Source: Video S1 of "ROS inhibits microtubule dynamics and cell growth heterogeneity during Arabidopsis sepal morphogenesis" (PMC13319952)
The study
The authors ask how reactive oxygen species relate to cortical microtubules and cell growth in developing Arabidopsis thaliana sepals. They compare wild type with ftsh4-5, a null mutant for a mitochondrial i-AAA protease, already known to have elevated reactive oxygen species and sepals of variable size and shape.

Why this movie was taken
It is a photobleaching (FRAP) experiment on live sepals carrying fluorescently tagged tubulin (grey; the methods name RFP-TUB6, with a plasma membrane marker, mCherry-RCI2A, also in the plants). Top row: six wild-type panels; bottom row: six ftsh4-5 panels. The yellow rectangles appear to mark the bleached areas, though the paper does not explain them. Stacks of 9 slices were taken about every 10 s after bleaching and, for quantification, shown as maximum projections. The printed clock (min:s) runs from 00:00 to 04:50. There is no scale bar.

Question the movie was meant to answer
What happens to the tubulin signal in the bleached areas over about 5 min, and how do wild type and ftsh4-5 compare?

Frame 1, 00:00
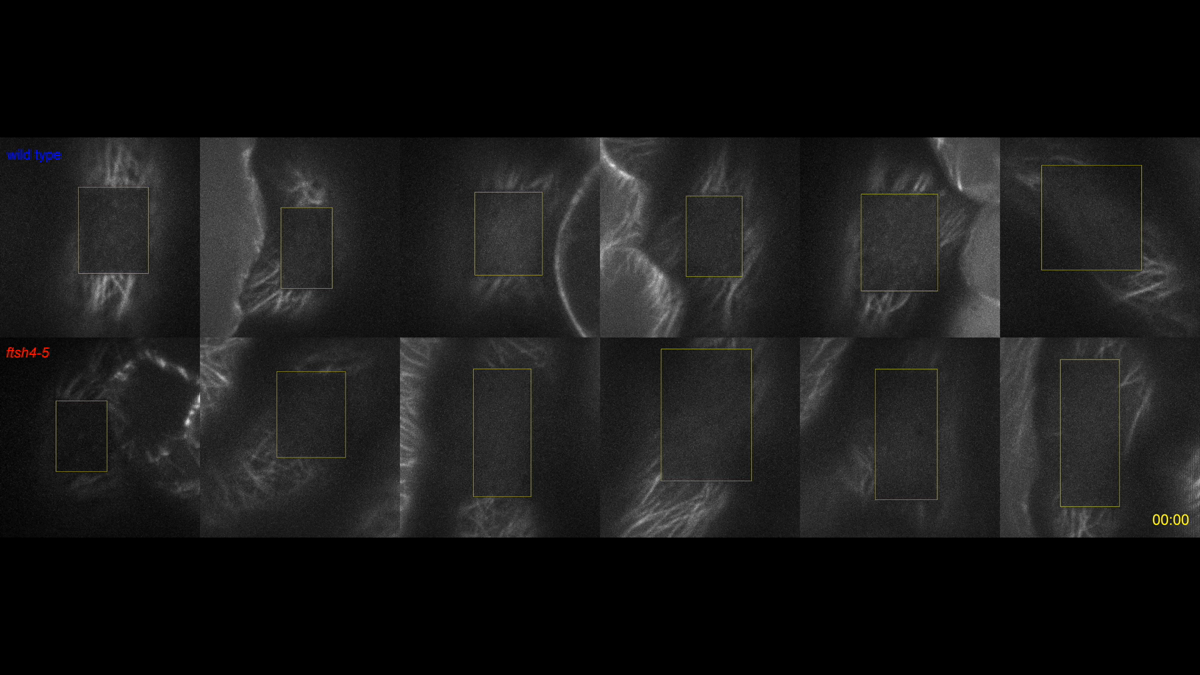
These are living sepal epidermal cells, whose cortical microtubules lie just inside the plasma membrane. In plant cells generally, these arrays guide cellulose synthase and so help set the direction in which the wall resists turgor and the cell expands. The microtubules are not fixed: tubulin dimers add and leave mainly at the ends, new microtubules branch from old ones, and severing frees them to treadmill. FRAP probes this turnover. The laser destroys fluorescence, normally without removing the polymer, so filaments should reappear only as unbleached RFP-TUB6 enters new or regrowing microtubules. Free dimers diffuse in within seconds, whereas the array takes minutes to rebuild. If the excess reactive oxygen species in ftsh4-5 alter microtubule stability, its recovery should differ in rate or extent.

The cells have just been bleached. Inside the boxes, both genotypes show almost no filaments, only a faint haze that could be free tubulin, membrane marker or out-of-focus light. Labelled microtubules survive just outside, most clearly at the box ends in wild type, where bundles stop at the boundary as if cut, although their dark continuations are probably still there. Mutant cells also keep labelled filaments nearby, forming a criss-crossed mesh in the second panel. Both genotypes therefore start from a similarly emptied signal, with unbleached tubulin close by.

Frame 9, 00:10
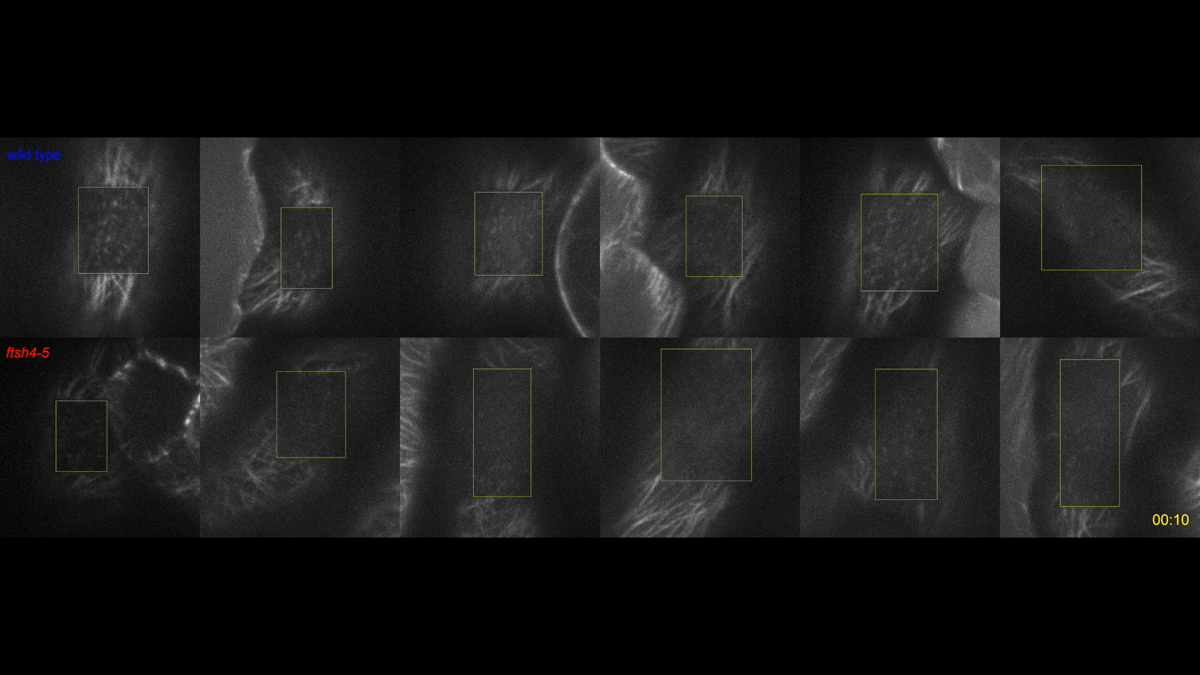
Unbleached RFP-TUB6 has already begun entering polymer inside the bleached areas, and the wild-type cells show this more brightly. Within about 10 s, the first and fifth wild-type cells fill with short dashes, and the second and third show finer specks. The dashes are scattered through the box, about as strong at its centre as near its edges, so free dimers have probably diffused in and been captured at many growing ends. In Arabidopsis cotyledon cells plus ends grow about 7 µm per minute (PMC5443160), so 10 s would give each only a labelled tip of about 1 µm on a still-dark filament. New nucleation could add some.

The ftsh4-5 cells have weaker spots, clearest in the first, third and fifth panels. Their unbleached filaments are mostly weaker too, and against that standard these three cells incorporate tubulin about as well as wild type. The fourth mutant and sixth wild-type cells are informative: their haze brightens by more than a tenth while hardly any filament appears. Soluble tubulin, perhaps with membrane marker drifting sideways, has probably arrived before being built into polymer, so supply is unlikely to be what limits the slow cells.

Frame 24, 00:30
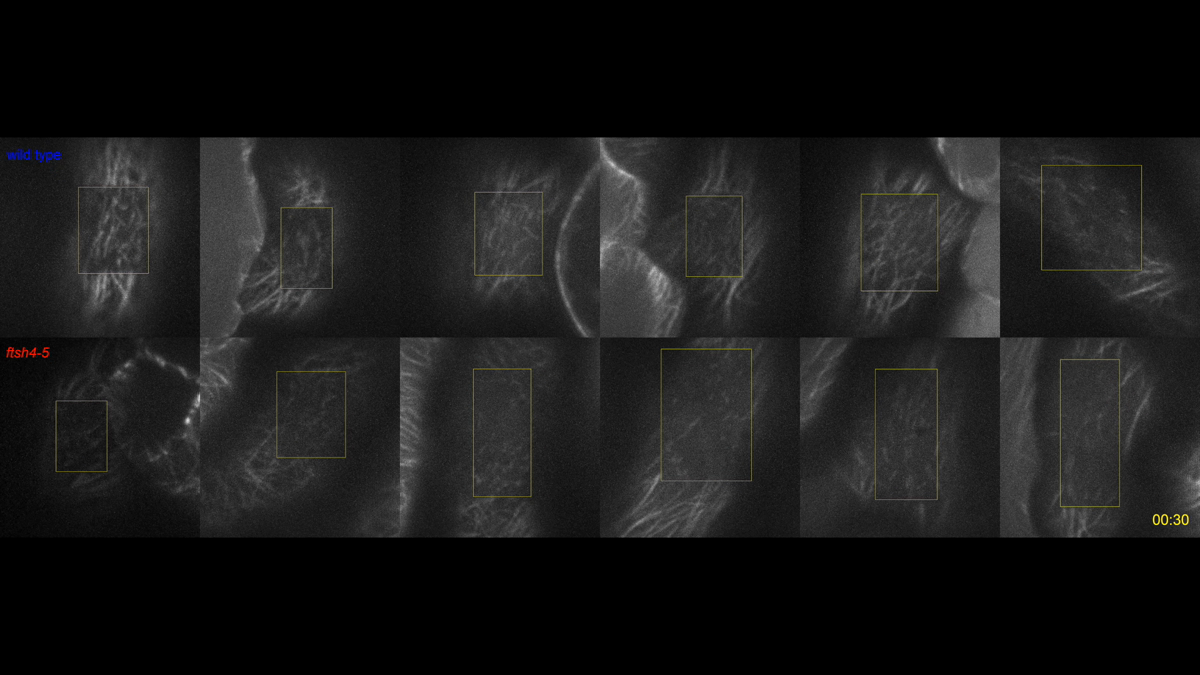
The wild-type cells are extending their labelled microtubule tips into recognisable filaments. In the first and fifth cells, the scattered dashes lengthen step by step and begin to join or overlap, running mostly along the direction of the bundles that survived outside the box. The third and fourth show thinner strands, and the slow sixth cell now has short segments. Recovery still arises throughout the box, supporting growth at many dispersed ends rather than invasion from the margins. The shared alignment suggests that new polymer follows the existing, still-dark array, probably by growing along older microtubules and bundling with them, so the cell renews its tubulin without losing its orientation.

The ftsh4-5 cells are now incorporating RFP-TUB6 too: all six show specks or short dashes. They look sparse and faint, but much of that is their dimmer label. Compared with each cell's own unbleached filaments, the first, second, third and fifth mutant cells have recovered about as far as wild type. The fourth and sixth lag by this measure as well, although their unbleached filaments are the strongest of the mutant set. In those two, fewer growing ends, slower elongation or more stable polymer could each explain the delay.

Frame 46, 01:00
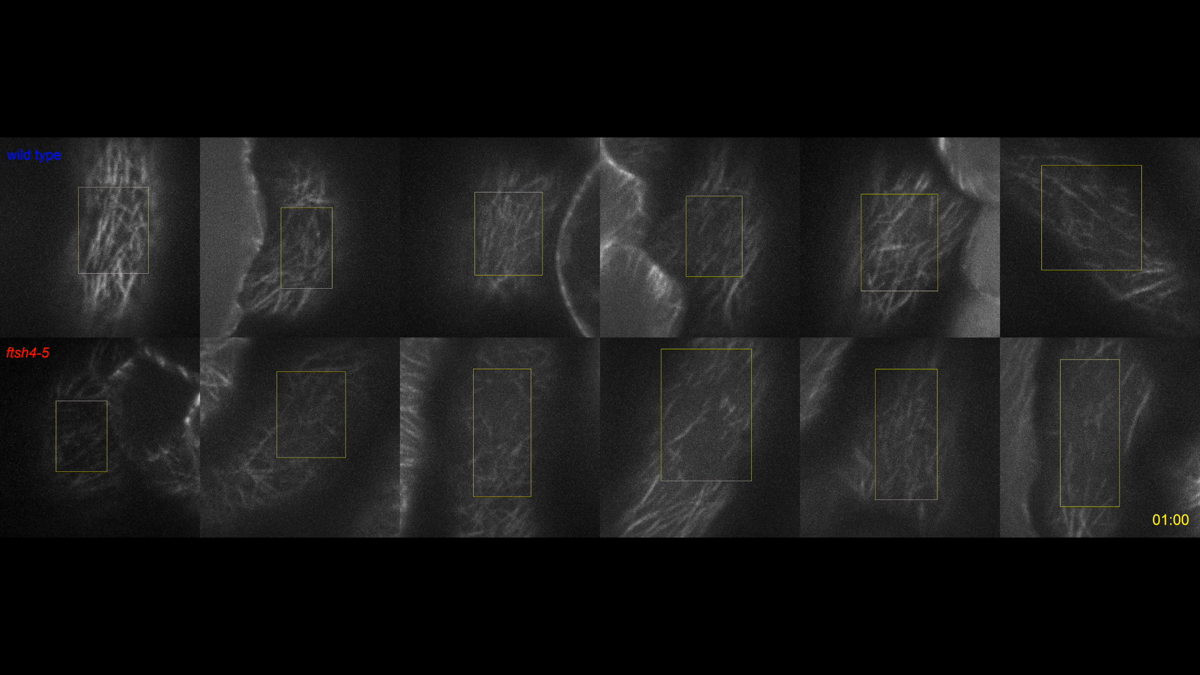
Wild-type cells have now replaced enough tubulin for continuous filaments to reappear. In the first cell, the dashes have merged into long bundles that run into the surviving ones outside, with little break at the bleach boundary, though this cell also brightens a little outside its box, so focus may help. The fifth cell has long strands, some crossing at an angle, and even the slow sixth has built extended filaments. Filaments inside the boxes now show roughly 70% or more of the contrast of those outside, which implies that much of the array turns over within about a minute.

The ftsh4-5 cells are progressing too. The fourth has lengthened its specks into separate strands roughly parallel to its unbleached bundles, and the first, third and fifth show longer segments, so mutant microtubules do grow. Five of the six have reached the same range as wild type relative to their own unbleached filaments; only the sixth, at under half, falls clearly short. Wide unlabelled gaps remain in the fourth and sixth. They may hold old, bleached polymer that is exchanging slowly, which would fit more stable microtubules, but a sparser array or fewer growing ends would look similar.

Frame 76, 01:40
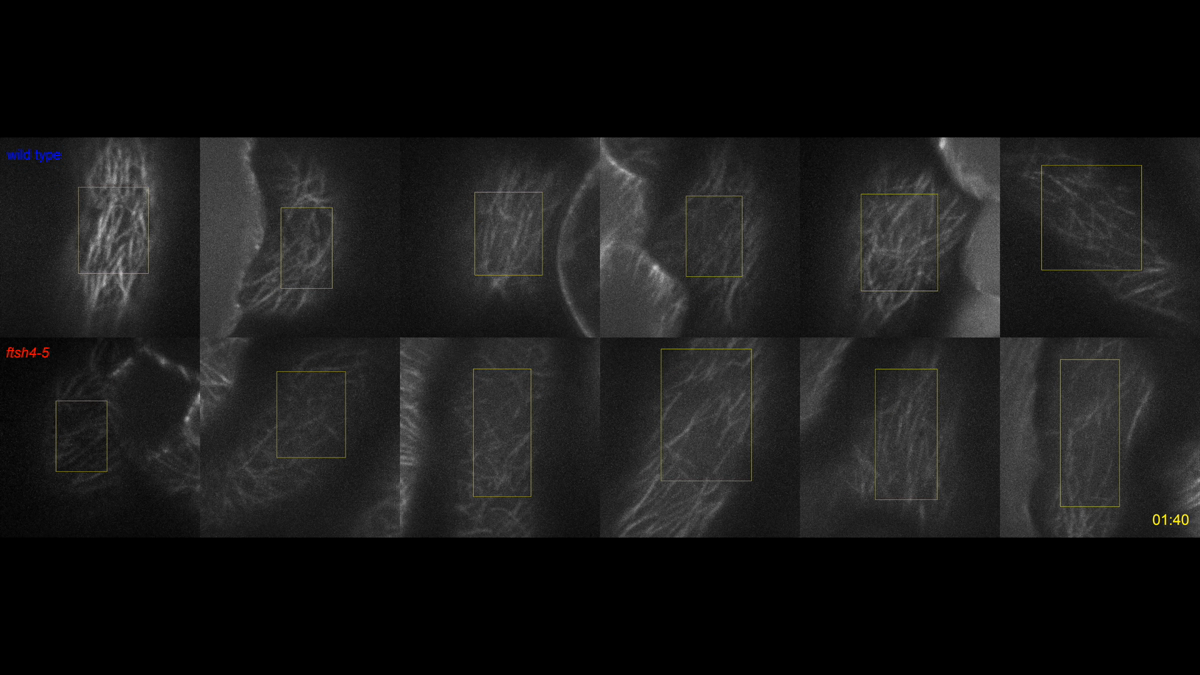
The wild-type cells are approaching a steady state, in which tubulin keeps exchanging but adds little new labelled polymer. The first cell is the exception, still gaining about a quarter in filament contrast since 01:00; its bundles inside the bleached area are now about as bright as those outside, and their crossings keep changing, so the array is also remodelling. The fifth cell fills in a finer, denser mesh.

The ftsh4-5 cells split into two groups. The first three have nearly levelled off, with longer, crossing strands in the third, while the other three still gain about a fifth to a quarter. The fourth extends its short strands into long filaments, several reaching across the boundary towards unbleached bundles, and the fifth builds a set of near-parallel filaments. Mutant microtubules can therefore grow far and rebuild local order, which makes a large, permanently non-exchanging pool less likely. The fourth and sixth keep unlabelled gaps, which could be slowly exchanging polymer or simply sparse array. Slower turnover is thus a possibility for some mutant cells, not a property all six share.

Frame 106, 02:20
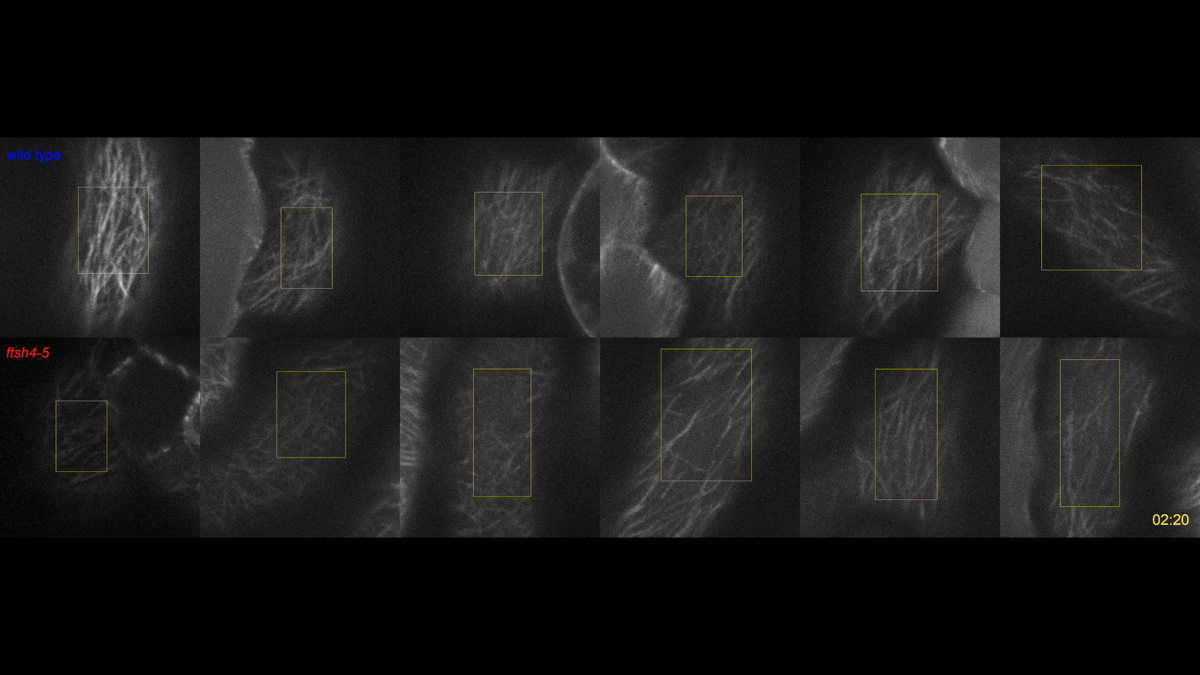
The wild-type cells are now mainly reorganising polymer they have already relabelled. In the first cell, shorter strands and crossings give way to longer, more continuous bundles near the cell's long axis, running through both ends of the bleached area. In other plant cells, microtubules meeting at shallow angles bundle, while steep encounters provoke shrinkage (PMC4389349) and crossovers can be severed. Either could act here, though single events cannot be resolved. The other wild-type cells change little overall, consistent with a plateau.

Three ftsh4-5 cells are still adding labelled polymer. The fourth strengthens its oblique bundles and the sixth builds more continuous strands, each gaining more than a fifth in filament contrast since 01:40, and the fifth gains a little within its near-parallel set. The second and third lose contrast outside the box as well, which suggests imaging bleaching or focus drift rather than local depolymerisation. The fourth cell's central gap persists, but its unbleached bundles are also widely spaced, so a sparse array probably explains part of it. Prolonged gain in the fourth and sixth cells, against a wild-type plateau, is consistent with slower exchange in those two.

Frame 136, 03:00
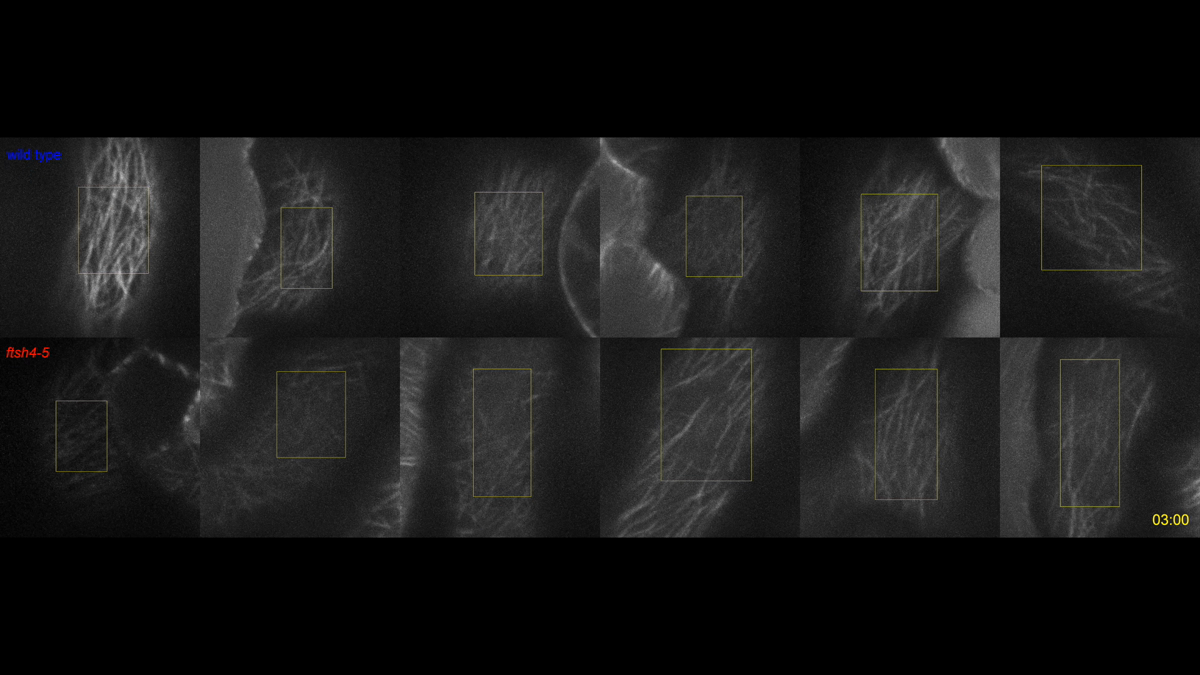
The wild-type cells now hold a dynamic plateau: their microtubules keep changing position, but the bleached areas gain little further signal. In the first cell, bundles still run near the long axis, yet shallow-angle crossings persist among them, which looks like ongoing rearrangement rather than steady progress toward a more ordered array. Its tubulin signal stays nearly constant inside and outside the box, so assembly and loss are roughly balanced.

The ftsh4-5 cells are also mostly remodelling. The fourth has stopped gaining and keeps long oblique bundles that run through the bleach boundary, and the fifth resolves into fewer, more distinct strands, perhaps through bundling or loss of weaker filaments. The sixth extends one strong strand along the side of its bleached area. The second loses contrast inside and outside alike while part of a neighbouring cell comes into view, so focus drift probably explains its fading. Since the fourth and sixth cells have rebuilt long labelled filaments, their slow start points to delayed exchange rather than inability to polymerise.

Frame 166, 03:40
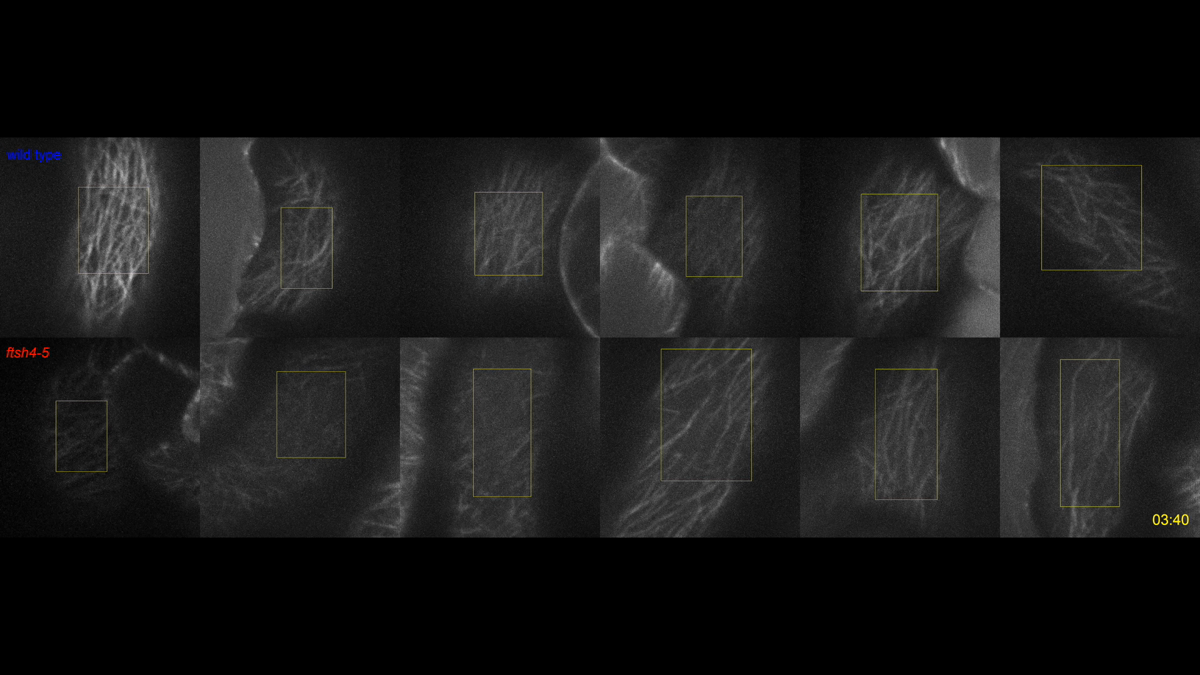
The wild-type cells keep rebuilding their arrays at a roughly constant tubulin signal, so exchange continues after fluorescence recovery has levelled off. In the first cell, the long, thick bundles of 03:00 give way step by step to a finer mesh with more crossings, both inside the box and just beyond it. New microtubules branching off older ones, together with loss of some bundled polymer, could do this, although a slight focus change could also alter which strands show. The other wild-type cells change less.

The ftsh4-5 cells mostly keep their layout. The fourth holds its main oblique bundles and the fifth its near-parallel set. The sixth changes most: the strand along one side now runs the full length of the bleached area and bends round towards the cell's other side at its end, as if growing microtubules were following the cell's outline, though a focus shift could have exposed an existing bundle. Its filament contrast rises a little further, the last of the mutant cells to level off. A bundle that stays in place can still exchange its individual microtubules, so the persistence seen in the fourth and fifth does not by itself show greater stability.

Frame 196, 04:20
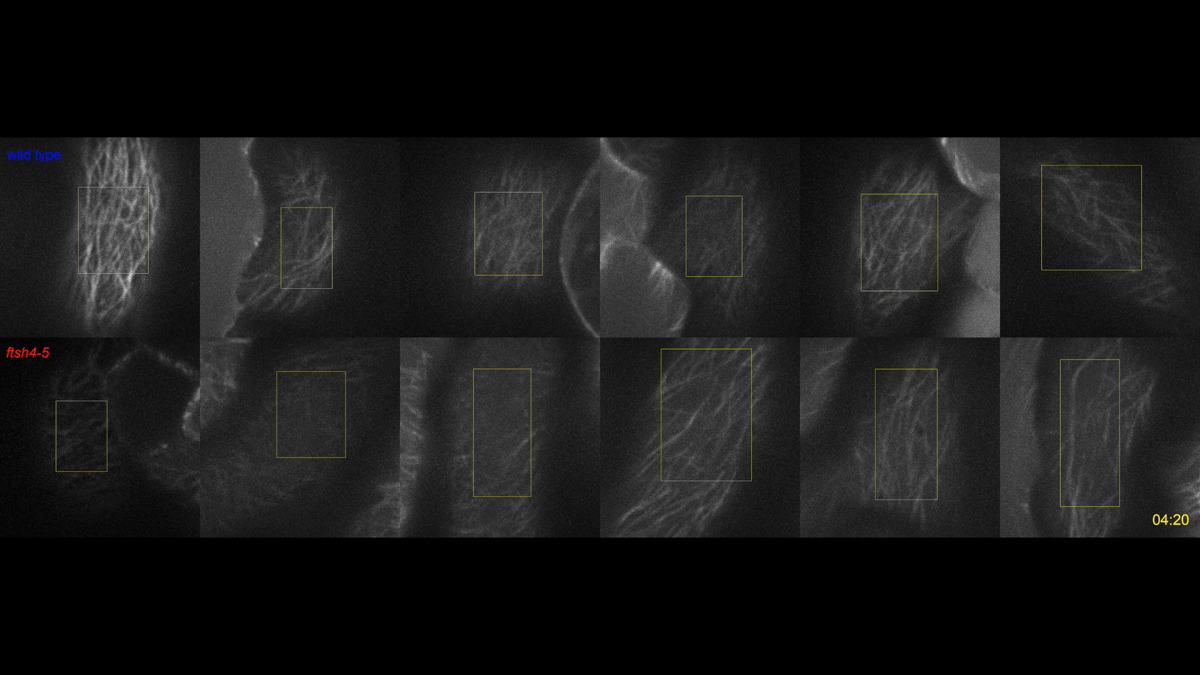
Both genotypes stay on the plateau, with tubulin redistributing among microtubules rather than adding much new signal. In the first wild-type cell, oblique and nearly transverse strands gradually cross the mainly lengthwise mesh in the upper part of the bleached area. A bright crossing just below the box stays recognisable for these 40 s, although one of its arms slowly weakens. Some junctions therefore outlast neighbouring strands that rearrange within tens of seconds, perhaps through branching nucleation and selective loss, though single events are not resolved.

The fourth ftsh4-5 cell also remodels: its few dominant bundles become less prominent, and finer strands appear between them, partly filling the earlier gaps. This fits a mutant array that is still exchanging rather than frozen. The second mutant and the fifth and sixth wild-type cells fade inside and outside their boxes, so imaging bleaching or focus is likelier than depolymerisation. With filament recovery levelled off in both rows, this interval says more about remodelling than about a genotype difference in exchange.

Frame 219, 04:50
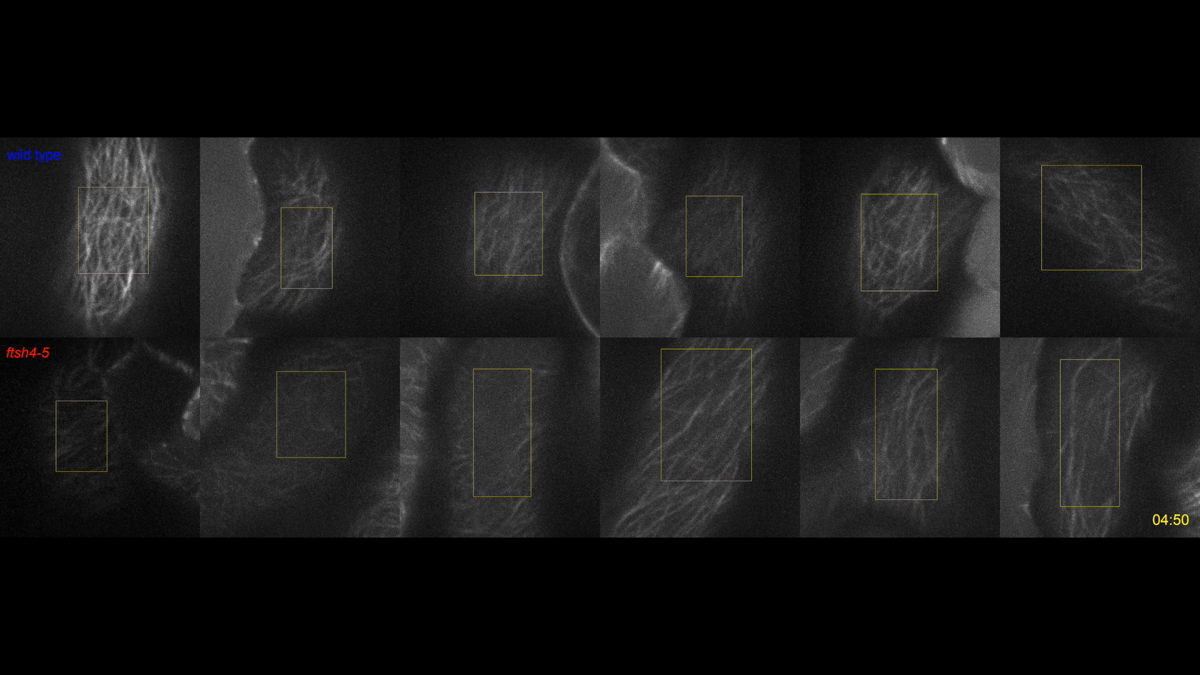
The wild-type cells are still remodelling their relabelled arrays. In the first cell, one arm of the crossing just below the bleached area fades strongly between 04:20 and 04:40, leaving a bright bar and only a faint remnant. That microtubule set probably shrank or was severed at the crossover, or the two zippered into a bundle; the bar brightens somewhat as the arm fades, which favours bundling. Within the box, a strand lying across the cell becomes more distinct among the lengthwise ones, so new directions are still being added.

The fourth ftsh4-5 cell gains finer strands between its oblique bundles, so its sparse areas keep filling and its array is clearly not frozen.

Over five minutes, both genotypes rebuild filaments throughout the bleached areas. Measured against each cell's own later level, filaments half-recover in roughly 10 to 30 s in wild type and in four mutant cells, with similar medians for the two genotypes. The fourth mutant cell takes about 45 s, and the sixth was also slow to level off. Slower turnover, perhaps from more stable microtubules, may therefore apply to some ftsh4-5 cells, but six cells per genotype do not show a general delay, and nothing here tests the role of reactive oxygen species.

